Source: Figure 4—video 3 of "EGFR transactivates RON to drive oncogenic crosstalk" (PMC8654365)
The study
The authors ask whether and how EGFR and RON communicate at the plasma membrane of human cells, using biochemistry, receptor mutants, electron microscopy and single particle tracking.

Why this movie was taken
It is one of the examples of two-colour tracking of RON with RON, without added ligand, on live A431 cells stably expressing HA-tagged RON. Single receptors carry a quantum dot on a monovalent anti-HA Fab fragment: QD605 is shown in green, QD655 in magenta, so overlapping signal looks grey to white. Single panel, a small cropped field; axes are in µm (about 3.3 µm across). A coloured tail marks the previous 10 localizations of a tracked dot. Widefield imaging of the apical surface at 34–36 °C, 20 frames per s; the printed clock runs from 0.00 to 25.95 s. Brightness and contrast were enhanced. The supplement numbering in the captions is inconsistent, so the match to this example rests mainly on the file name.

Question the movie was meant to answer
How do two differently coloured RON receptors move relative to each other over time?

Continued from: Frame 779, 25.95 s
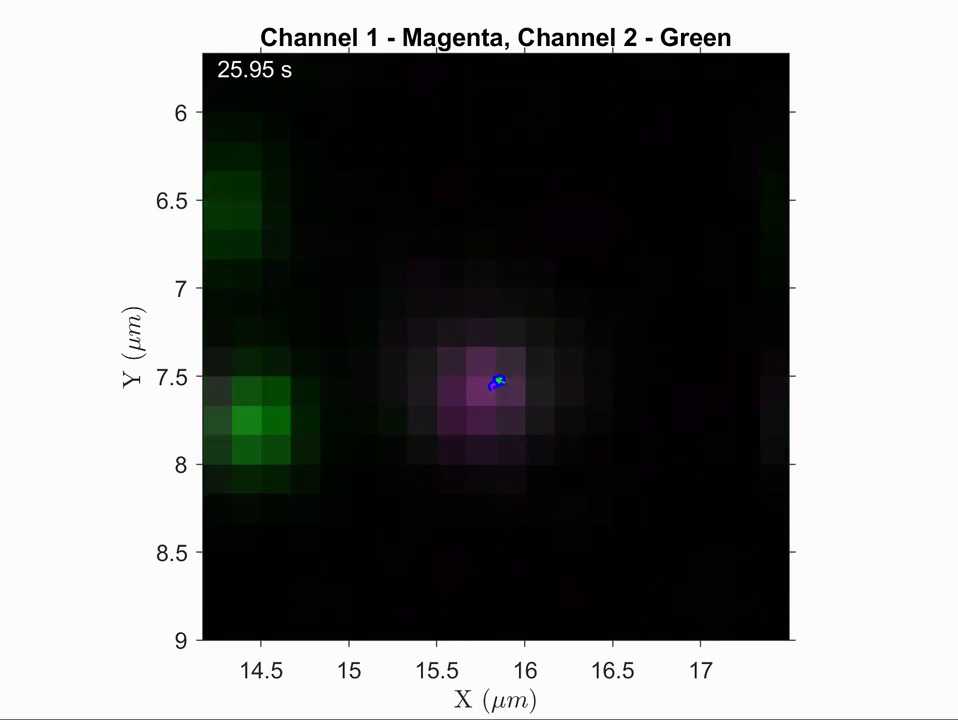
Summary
RON is a membrane-spanning receptor kinase that normally diffuses laterally; it can also dimerize without ligand when overexpressed (PMC9956929). Here one QD605-RON and one QD655-RON shared a patch of apical membrane from 0.00 to 25.95 s without added ligand. Whenever both labels were bright, their centres lay within about 0.1 µm, usually 0.03–0.05 µm. They jittered in step, shifted together by about 0.2 µm at 1.20–1.40 s (partly reversed by 1.75 s), by about 0.1 µm at 4.65–4.75 s, and crept about 0.15 µm between 8.65 and 9.85 s. Afterwards they hardly moved, ending about 0.4 µm from their start. Each label dimmed or went dark repeatedly but returned beside the other, as expected of quantum dot blinking on receptors that stayed. The upper QD605-RON took steps about three times larger over the same time, so nearby membrane permitted faster diffusion. Left-hand receptors approached and parted without stable pairing. The pair is probably a long-lived complex that became strongly restrained, perhaps including unlabelled RON or EGFR.

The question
The two differently labelled central RON receptors stay together and move as one, slowly and mostly confined, with no visible separation. Through about 8 s, even their small frame-to-frame movements match, while those of the upper receptor do not follow them, so the shared motion belongs to the pair and not to the whole field. Receptors roaming separately within a domain would not do this; a complex, or a tiny domain or cluster moving as one body, would. In the paper's movie of a dissociating RON pair the labels part to about 0.3 µm, which would have been seen here. After about 11 s the pair is too still and the dots too dim to test joint motion, so only persistence is shown; QD655 flickering off repeatedly between 14.15 and 16.00 s leaves further gaps. Diffraction-limited imaging cannot show direct contact, or exclude two dots sticking to each other. One selected pair cannot give a dimer lifetime, and without a ligand-treated comparison, ligand effects are untested.

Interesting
First, the pair progressively loses mobility. The shared part of its movement falls from about 0.05 µm per 0.07 s in the first 4 s to about 0.03 µm at 4–8 s, 0.02 µm at 8–11 s, and then below detection. The decline is fairly certain, the cause is not. Tethering to the cytoskeleton or capture in a clathrin-coated pit are possible; immobile EGFR gathers in such pits even without ligand (PMC4648588). Tracking alongside labelled actin or clathrin would test this.

Second, arrest does not require a visible partner. The upper QD605-RON stopped for about 0.4 s (2.75–3.15 s), moving less than the pair, then resumed, and the left-hand QD605-RON is often restrained while its QD655 neighbour comes and goes (4.45, 21.45, 23.45 s). EGFR also switches between free, confined and immobile states (PMC4648588). Unlabelled RON or EGFR partners are a guess; labelling or removing EGFR would test it.

Third, the QD655 centre sits about 0.02 µm to the same side of QD605 for most of the recording, as imperfect channel registration would give. After about 20 s the separation grows to about 0.05 µm and changes direction. That could be error from dim or defocused dots, or a slight rearrangement within a cluster; I have low confidence in a biological cause. Two-colour beads and swapped labels would decide.

